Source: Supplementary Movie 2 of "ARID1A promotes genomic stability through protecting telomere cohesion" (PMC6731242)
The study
The authors work with human ovarian clear cell carcinoma cells that have or lack ARID1A, a subunit of the BAF (SWI/SNF) chromatin-remodelling complex often mutated in cancer, and ask how its loss affects chromosomes and cell division.

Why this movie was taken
It is one of three live recordings to be compared: RMG1 parental cells with normal ARID1A (Movie 1), RMG1 cells with ARID1A knocked out (Movie 2, this one) and TOV21G cells with mutated ARID1A (Movie 3). The identification rests on the caption and file order; nothing is labelled in the frames. Red is SiR-DNA, which stains DNA and shows the nuclei. Green is Tubulin-GFP delivered by a BacMam virus, which marks microtubules; not every cell shows it clearly. Single panel, inverted wide-field fluorescence microscope, 20x objective, 37 °C, 5% CO2. Filming lasted 24 h; the file has 101 frames, and it is not stated whether it covers all of that time. The frame interval is not given, and no clock or scale bar is seen.

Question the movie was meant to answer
How do cells without ARID1A go through mitosis, and what do their chromosomes do during it?

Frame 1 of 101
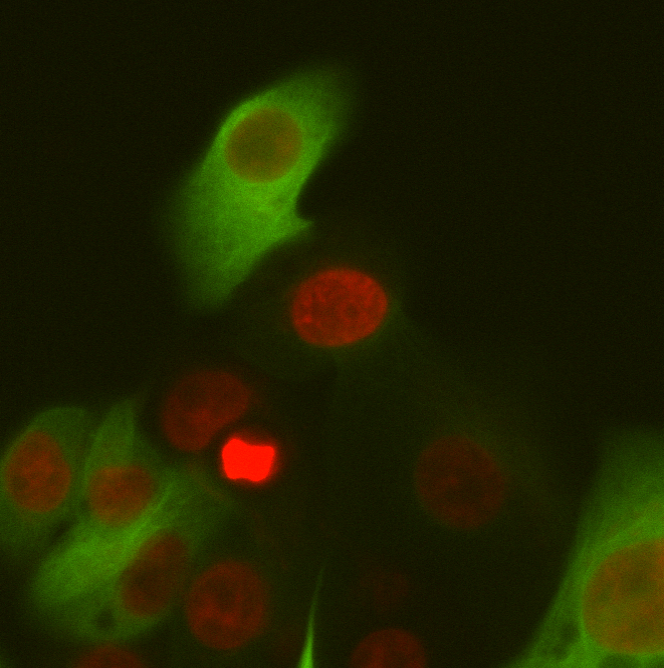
Nearly all of these carcinoma cells, by the file order RMG1 with ARID1A knocked out, are in interphase: SiR-DNA fills smooth oval nuclei, and Tubulin-GFP, in the few cells that express it well, spreads through flattened cytoplasm and is largely excluded from the nucleus, with faint fibres but no spindle. ARID1A helps the BAF complex reposition nucleosomes, so its loss can alter both gene expression and chromosome structure. At mitosis, a cell should round up, compact its chromosomes, rebuild its microtubules into a bipolar spindle, align the chromosomes and hold them until every kinetochore is attached, then part the sister chromatids cleanly. The recording asks where that sequence falters without ARID1A.

One cell in the cluster already holds its DNA in a small, dense, angular block, far brighter than its neighbours' nuclei. This may be a mitotic chromosome mass, but a pyknotic, dying nucleus would look similar; without visible tubulin there, and with the signal saturated, only its later behaviour can decide. The nucleus between this cluster and the upper tubulin-positive cell has brighter, coarser chromatin, possibly approaching mitosis, though uneven dye uptake could contribute. The cell at the lower right edge has an unusually large nucleus, perhaps from extra genome copies, which one image cannot establish.

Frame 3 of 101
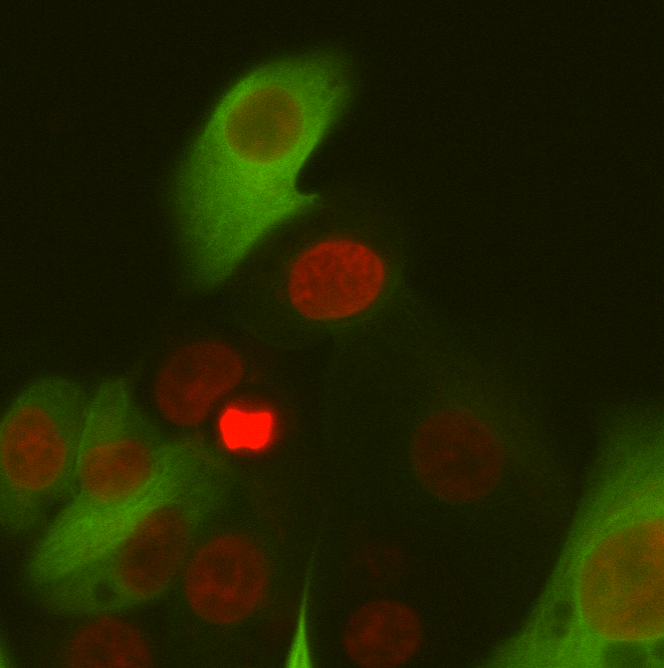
No cell enters or leaves mitosis over this short interval. The dense DNA block keeps its compact, notched outline, neither splitting into two masses nor loosening back into a nucleus. A chromosome mass held at metaphase by the spindle checkpoint would look this steady, but so would the collapsed chromatin of a dying cell, so the persistence does not decide between them. The neighbouring nucleus is indented on the side facing this cell, possibly because a rounded, stiff cell is pressing on it; both mitotic and dying cells round up.

The brighter, coarse nucleus I flagged as possibly nearing mitosis keeps its smooth border and internal texture, with no progressive condensation, so the case for prophase is weaker for now. Tubulin-GFP remains spread through flattened interphase cytoplasm with no spindle. All the cells shift together, which is drift of the field rather than migration.

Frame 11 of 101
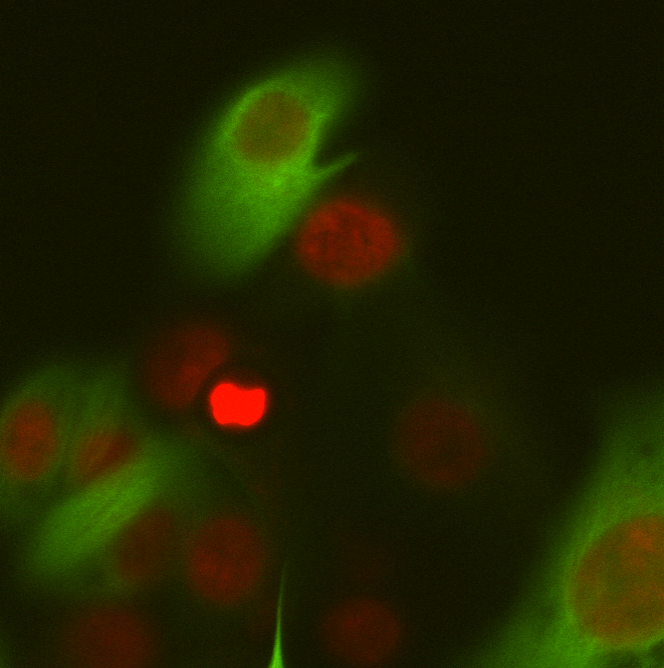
The coarse-textured nucleus may be heading into mitosis. Between frames 3 and 10 its SiR-DNA gathers into more distinct clumps and strands separated by darker gaps, as early chromosome condensation would produce; the change is modest. The border stays smooth, tubulin remains excluded from the nucleus and no spindle is visible, so late G2 or simply textured interphase chromatin remains possible. This nucleus also moves toward the tubulin-rich cell above, beyond the shared drift, so its cell is probably shifting. That upper cell extends a pointed, tubulin-containing protrusion, as a spreading interphase cell does.

The dense DNA block still neither divides nor decondenses. The time per frame is not given, so its persistence over these few frames cannot be called too long for metaphase, and arrest, an ordinary metaphase and death all stay open. In frame 11 the flat cells' nuclei blur while the block stays crisp, so its DNA probably lies higher, consistent with a rounded cell in any of these states.

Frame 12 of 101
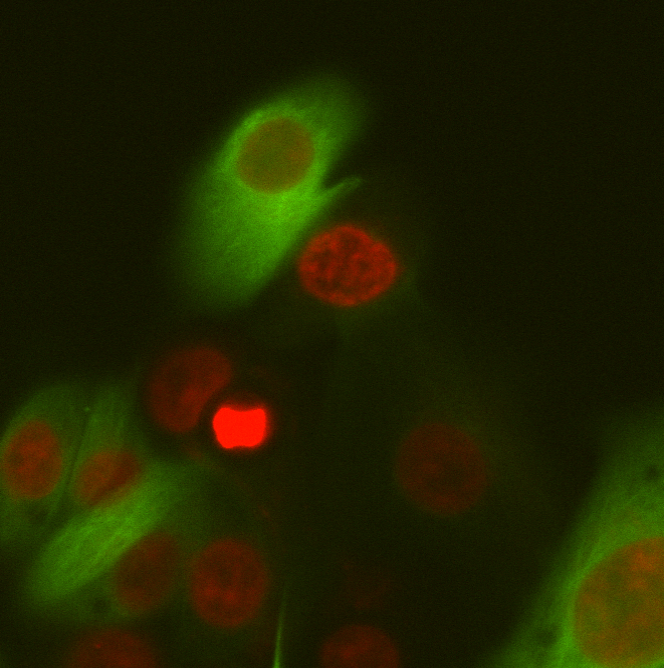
The cell beside the upper tubulin-rich cell now looks more convincingly like it is in prophase. Its SiR-DNA is drawn into thick, winding strands with dark gaps between them, and much of the chromatin lies along the nuclear rim, as expected when condensin compacts chromosomes still attached to an intact envelope. Sharper focus accounts for part of this change, but the other nuclei sharpened too and stayed comparatively smooth, so the coarse texture belongs to this cell. Faint Tubulin-GFP is still shut out of the nucleus, so the envelope has probably not broken down. A short, slightly brighter tubulin streak now lies against the nuclear rim on the side facing open space, probably microtubules growing from a centrosome that is becoming more active; separate centrosomes cannot be distinguished. The weak cytoplasmic haze still spreads wide, so rounding is not evident.

The dense DNA block keeps its notched shape, with no separation or decondensation, so arrest and death both remain possible. The neighbouring nucleus still curves around it. The tubulin-rich cells retain interphase arrays, their fibres merely clearer with the better focus.

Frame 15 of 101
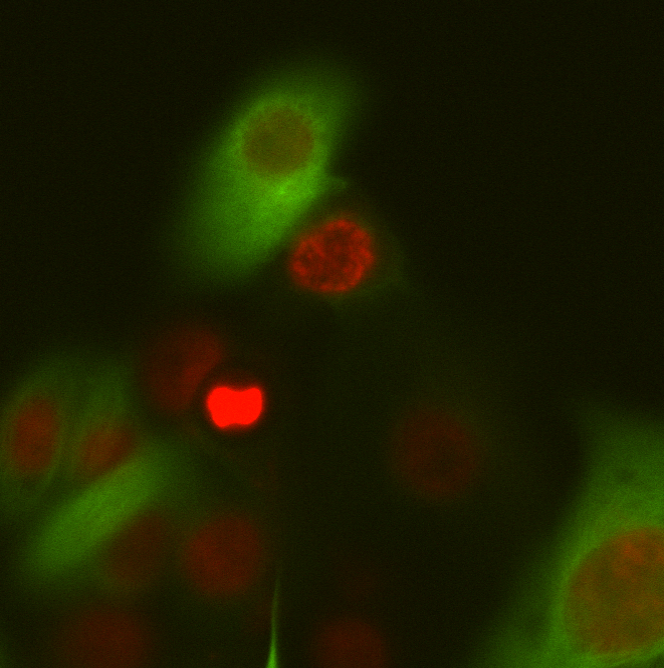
The cell beside the upper tubulin-rich cell has moved deeper into prophase. Its chromatin resolves into separate, short threads and clumps, many against the nuclear rim, and the nucleus has become smaller and rounder, losing its elongated oval outline mainly between frames 13 and 15. Condensin-driven compaction and release of the nucleus from a flattening cytoskeleton would probably produce both changes. Its threads stay crisp while the flat neighbours' nuclei blur, so its DNA now probably sits higher, as expected if the cell has begun to round. The tubulin streak on the nuclear rim lengthens by frame 15 into an arc over one side of the nucleus, probably microtubules from centrosomes spreading along the envelope. Tubulin is still excluded from the interior, so despite the beaded edge the envelope is probably intact, and no spindle has formed.

The upper cell's protrusion looks shorter and blunter, probably retracting, with defocus contributing. The dense DNA block still neither divides nor decondenses.

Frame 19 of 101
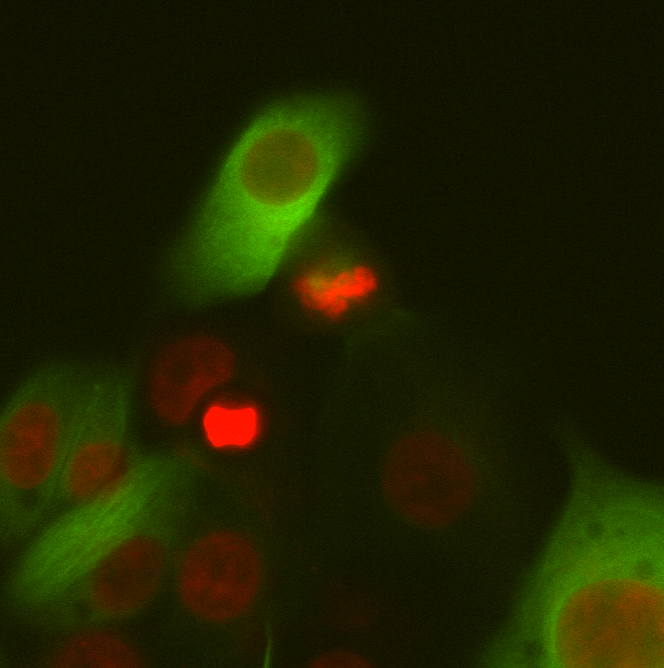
The cell beside the upper tubulin-rich cell has entered prometaphase. In frame 16 its chromosomes still lie around the rim of a hollow, now scalloped territory from which Tubulin-GFP is mostly excluded; by frame 17 tubulin has entered that space and the chromosomes have collapsed into a compact, ragged mass. The two changes together indicate that the nuclear envelope broke down between these frames and that spindle microtubules began to capture the chromosomes. By frame 19 the mass has flattened into a bent, uneven band with a broad bulge away from the tubulin-rich neighbour: congression is under way, but no straight metaphase plate has formed. A compact Tubulin-GFP focus appears at the chromosome edge nearest that neighbour in frame 17 and grows by frame 19 on the band's concave side. This is the early spindle, still too compact or too tilted to show two poles. Incomplete alignment is normal this early, so it is not yet evidence of an ARID1A-loss defect.

The upper cell has withdrawn its protrusion, as sharper focus now confirms. The dense DNA block remains undivided while its neighbour passes through these stages, which makes an ordinary metaphase less likely.

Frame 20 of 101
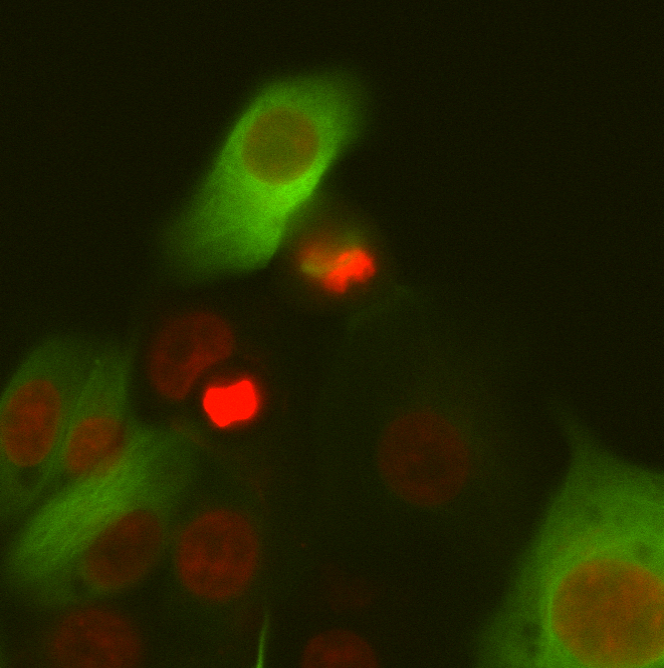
The dividing cell beside the upper tubulin-rich cell is still in prometaphase, and its spindle is now lengthening. The compact Tubulin-GFP mass of the previous frame has stretched into a lens shape lying along the chromosomes, as happens when the two poles move apart; this fits a bipolar spindle, although a further pole at another depth cannot be excluded. The chromosomes are not yet gathered on one plate. Part of the SiR-DNA is a compact, sharp mass, while the side toward the tubulin-rich neighbour has become dim and blurred. Those chromosomes probably lie at another depth, so the spindle may be tilting or the chromosome ring turning, rather than chromatin being lost. No sister separation is visible. Only about three frames have passed since envelope breakdown, too few to call this a delay.

The dense DNA block turns slightly as one piece without dividing. A rotating spindle or a loosely attached, rounded dying cell could do this, so its identity stays open.

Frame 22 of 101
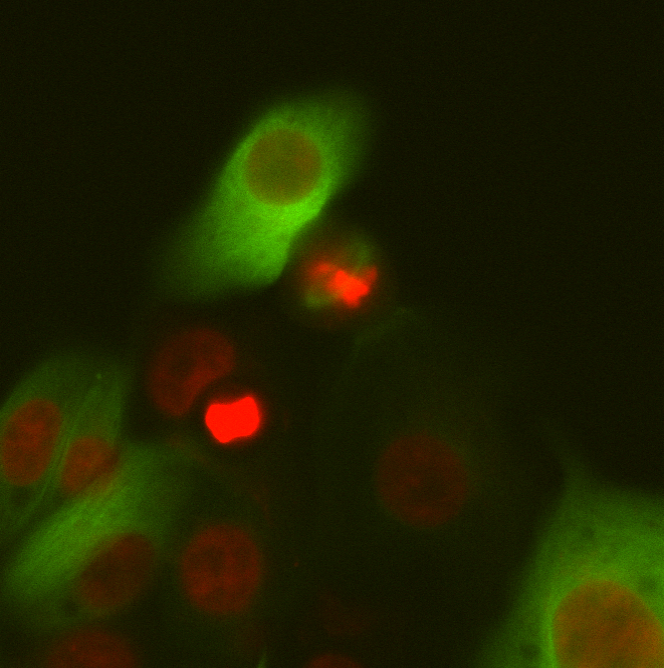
The dividing cell now has a clear two-poled spindle, with its chromosomes drawn into a rough band across it. Tubulin-GFP forms a continuous lens whose bright edges converge on two opposite ends, one facing the dense-block cell and one facing open space, as bundled spindle fibres running from pole to pole would. A third pole at another depth is therefore unlikely but not excluded. The chromosome band lies roughly across this axis, as pushing and pulling on kinetochores would arrange it, and the part near the tubulin-rich neighbour has sharpened, so that DNA was out of focus rather than lost.

Alignment is still incomplete: the band is uneven, and a lobe projects toward the outer pole, either chromosomes yet to congress or a tilted edge of the plate. No sisters have separated. About five frames have passed since envelope breakdown; with no stated interval, this cannot be called fast or slow.

The dense DNA block remains undivided.

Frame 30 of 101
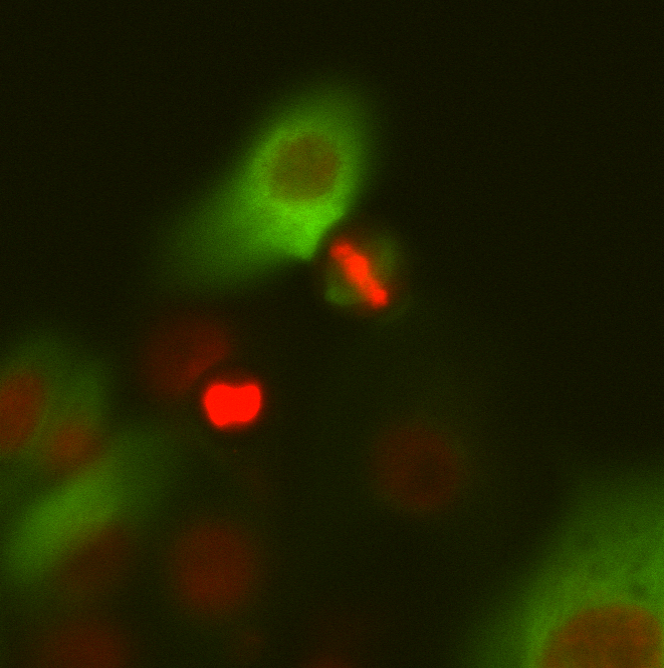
The dividing cell gathers most of its chromosomes onto a nearly straight metaphase plate, but has not entered anaphase. Congression is uneven: in frame 23 a clump trails toward the outer pole, in frames 24–25 small SiR-DNA spots lie off the band near both poles, and at frames 26–27 clumps still project from it. Kinetochore motors and chromosome-arm pushing probably brought these in, since by frame 30 the band is narrow and lies across a two-poled Tubulin-GFP spindle that has grown broader. The gap in the band at frame 29 closes by frame 30, so it was probably tilt or focus rather than sister separation. Stray chromosomes at other depths could still be missed.

About 13 frames have passed since envelope breakdown. Late-aligning, pole-proximal chromosomes would keep the checkpoint on, but whether this is slow cannot be told. In the ARID1A-normal recording one cell enters anaphase about 12 frames after breakdown and another about 24, if the frame intervals match, so such a time does not point to ARID1A loss.

The dense DNA block remains undivided.

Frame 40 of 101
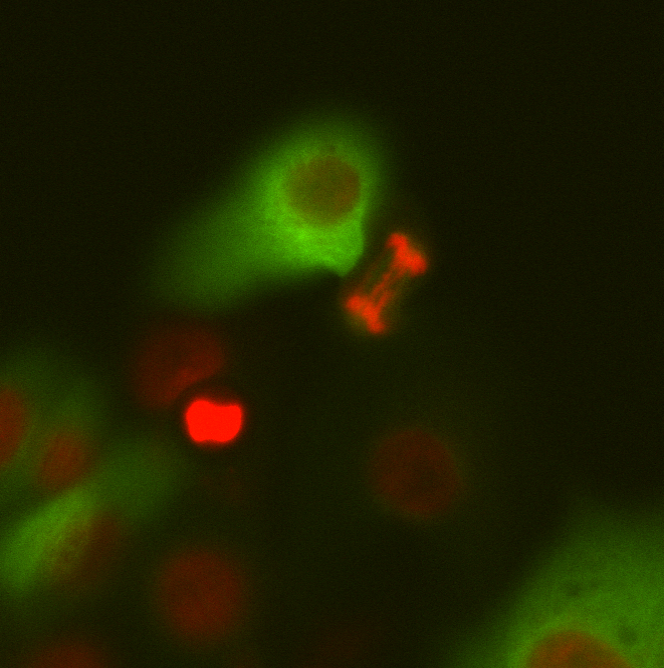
The dividing cell enters anaphase, but its two chromosome sets stay tied together by DNA. The plate holds through frame 35, and by frame 37 two sets have begun to part along the earlier pole-to-pole axis, so separase was probably activated after the checkpoint was satisfied. Already then, SiR-DNA strands span the gap; by frame 40 the sets are far apart, yet several thin, partly beaded threads still join them. Such continuous, stretched threads fit chromatin bridges better than whole lagging chromosomes, although a laggard could be hidden among them. No cleavage furrow is evident yet.

Sister DNAs left intertwined, residual cohesion or fused chromosome ends could each cause this. In other cells, BAF helps topoisomerase IIα untangle sisters, so ARID1A loss is a plausible cause. The dye is another: in four other human lines, SiR-DNA under imaging light entangled chromosomes and produced severe anaphase bridges without prolonging mitosis [PMC10509460]. One ARID1A-normal cell filmed with the same dye parts its sets without visible threads, but its dose of dye and light is unknown. Breakdown to anaphase took about 20 frames, between the roughly 12 and 24 seen in two ARID1A-normal cells if the intervals match. The dense DNA block remains undivided.

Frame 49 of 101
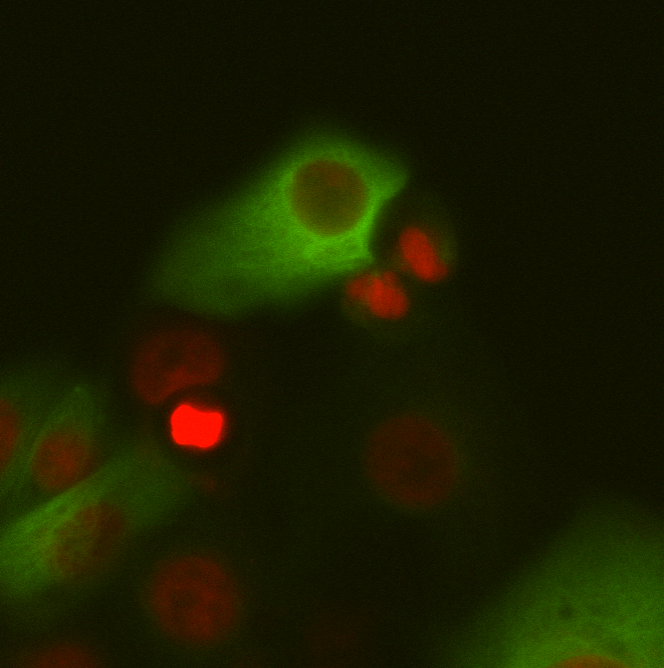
The dividing cell finishes separating its chromosomes and divides its cytoplasm, forming two daughters with unequally regular nuclei. At frame 41 the SiR-DNA strands are drawn into one narrow waist; in frame 42, in good focus, no continuous bridge is seen, only weak haze, and frames 43–44 leave a short tail on the outer set. Topoisomerase or nuclease activity may have resolved the bridge, or it may have snapped or thinned below detection.

Tubulin-GFP gathers into a bright link between the sets by frame 42, and through frames 43–47 fibres fan from it into both daughters. This is how midzone microtubules look when a cleavage furrow squeezes them into a midbody, although the link touches the upper cell's pointed edge, so some signal may be that cell's. Final abscission is not visible.

By frame 49 both chromatin masses are dimmer and broader, as expected during decondensation, yet the inner daughter's nucleus is lobed, perhaps because bridged or late chromatin distorted envelope reassembly. Early telophase nuclei can also be uneven, so whether the lobes persist matters. The dense DNA block remains undivided.

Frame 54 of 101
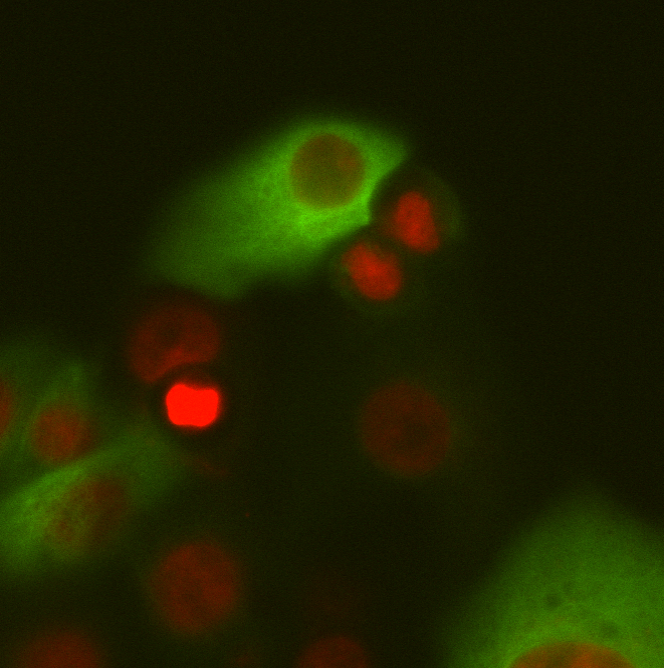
The two daughter cells are rebuilding interphase nuclei, and the inner daughter's strong lobing is partly easing. Its separate SiR-DNA lobes merge into a broader, fuller nucleus by frames 52–54, probably as chromatin decondenses and nuclear import swells the new envelope; both nuclei grow in outline. Much of the lobing at frame 49 was therefore probably a passing telophase shape, which weakens the idea that bridged chromatin had permanently distorted it. A small notch remains, however, and the outer daughter's nucleus has become wedge-shaped, so neither is yet a smooth oval.

No DNA bridge or separate micronucleus is visible, though thin or out-of-focus DNA could escape detection. The Tubulin-GFP bundle between the daughters, still a bright fork in frame 51, shrinks to a small spot and then fades by frame 54, as a midbody does when its microtubules disassemble; whether abscission is complete cannot be seen. Each nucleus sits in a rounded tubulin haze, brightest at the outer daughter's far side, so the daughters have not clearly flattened. The dense DNA block remains undivided.

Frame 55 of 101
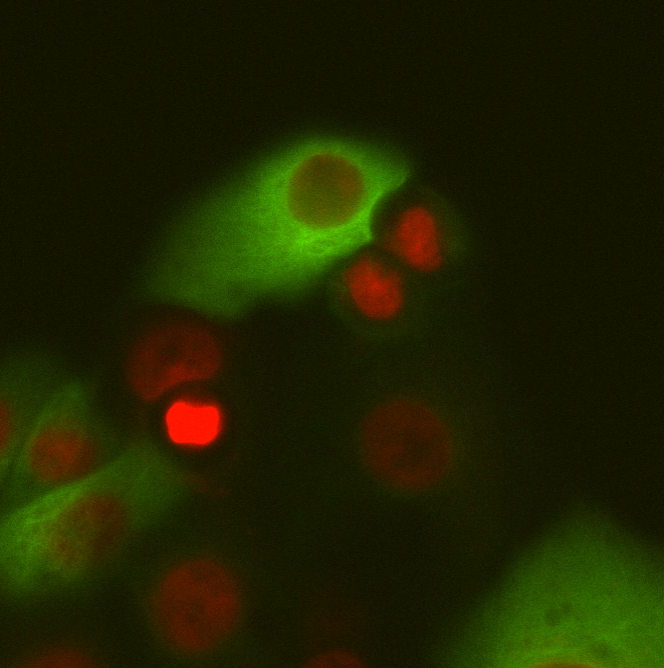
The two daughters remain in early G1-like reassembly, with no new event over this single interval. The inner nucleus keeps a shallow notch on its upper side and the outer one stays wedge-shaped; one frame is too short to show whether the smoothing continues. No DNA bridge or micronucleus appears. Both daughters keep a faint, rounded Tubulin-GFP haze, and the upper cell's edge still curves around the outer daughter between two pointed corners, as if a flat, anchored cell were accommodating a rounder one. The whole group shifts together, which is field drift rather than migration.

The dense DNA block keeps its notched outline, and the nucleus beside it stays curved around it. That DNA has stayed condensed for all 55 frames, while another cell went from prophase to two daughter nuclei, which favours dead, pyknotic chromatin, though a very long mitotic arrest is not excluded.

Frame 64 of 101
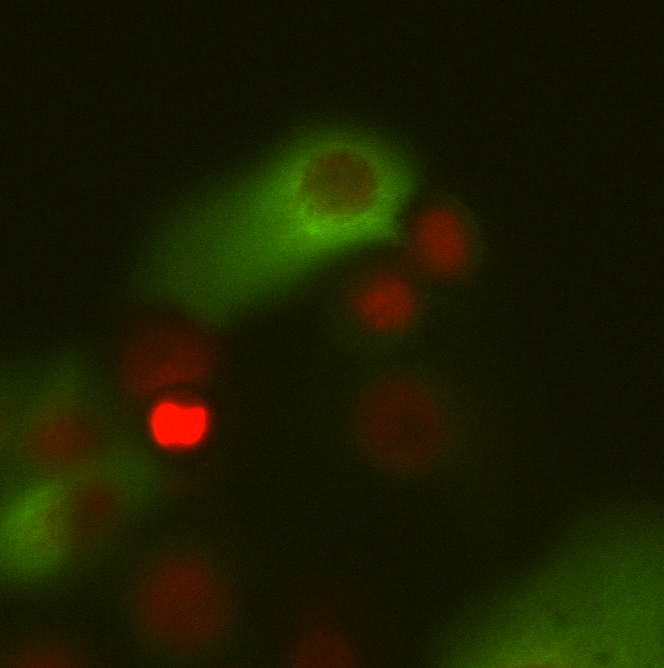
The two daughters continue into early interphase, and their nuclei enlarge and regain a more regular form. The inner nucleus loses most of its notch and becomes rounder, though a small upper peak remains at frame 63, while the outer one changes from a wedge toward an oval. Both outlines grow by roughly a quarter, and their SiR-DNA is dimmer at frame 63, when focus is good, so chromatin is probably still decondensing as the nuclei import protein; the further blur at frame 64 is defocus. The inner nucleus keeps a bright central clump, perhaps heterochromatin around a re-forming nucleolus.

The daughters' nuclei move about a quarter farther apart, mostly before frame 60, as cells do when they start to spread, and the inner cell's faint Tubulin-GFP haze seems broader, though too weak to confirm flattening. No bridge or micronucleus is visible, so the anaphase bridges have left no detectable DNA outside the nuclei; damage within them cannot be seen.

The dense DNA block stays condensed and undivided, further favouring pyknosis. Its curved neighbour nucleus has been shifting around it at a steady distance, hollow side always facing it.

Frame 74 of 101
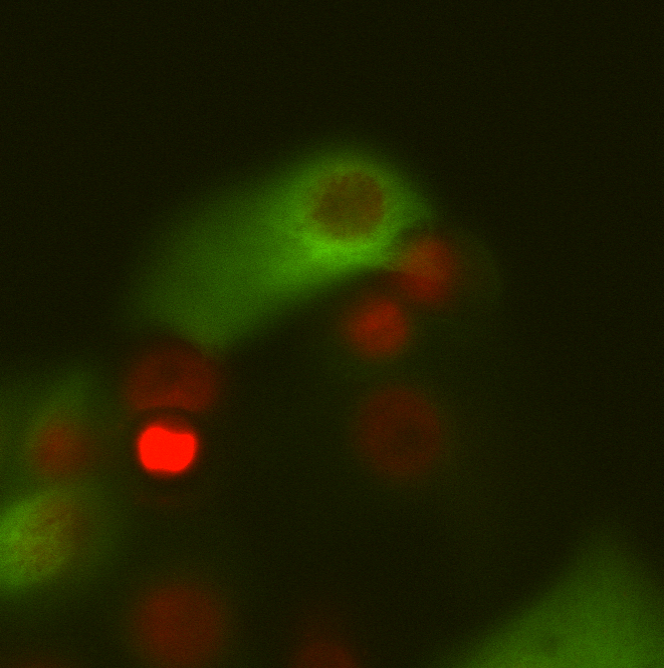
The daughters are still in early interphase, and the outer one now seems to be spreading. Its faint Tubulin-GFP haze, earlier a narrow rim, fans away from the upper cell by frames 69–74, as microtubule-containing cytoplasm would when a cell rebuilds adhesions and flattens. Its nucleus lies on the opposite side and shifts toward the upper cell beyond field drift, until its SiR-DNA overlaps that cell's tubulin-rich edge; one cell probably slides over the other, with blur adding to the overlap. This shift also brings the two daughter nuclei closer again, undoing much of their earlier separation, so that separation was not lasting migration apart.

Good focus at frames 66–69 shows coarse, bright chromatin clumps in the inner nucleus and a small peak on its upper edge. The peak could be a remnant of bridge-distorted envelope or ordinary unevenness, and later blur hides its fate. No bridge or micronucleus is visible.

The dense DNA block turns or tilts, changing its notches, but stays condensed, as pyknotic chromatin would, and its curved neighbour continues to swing around it.

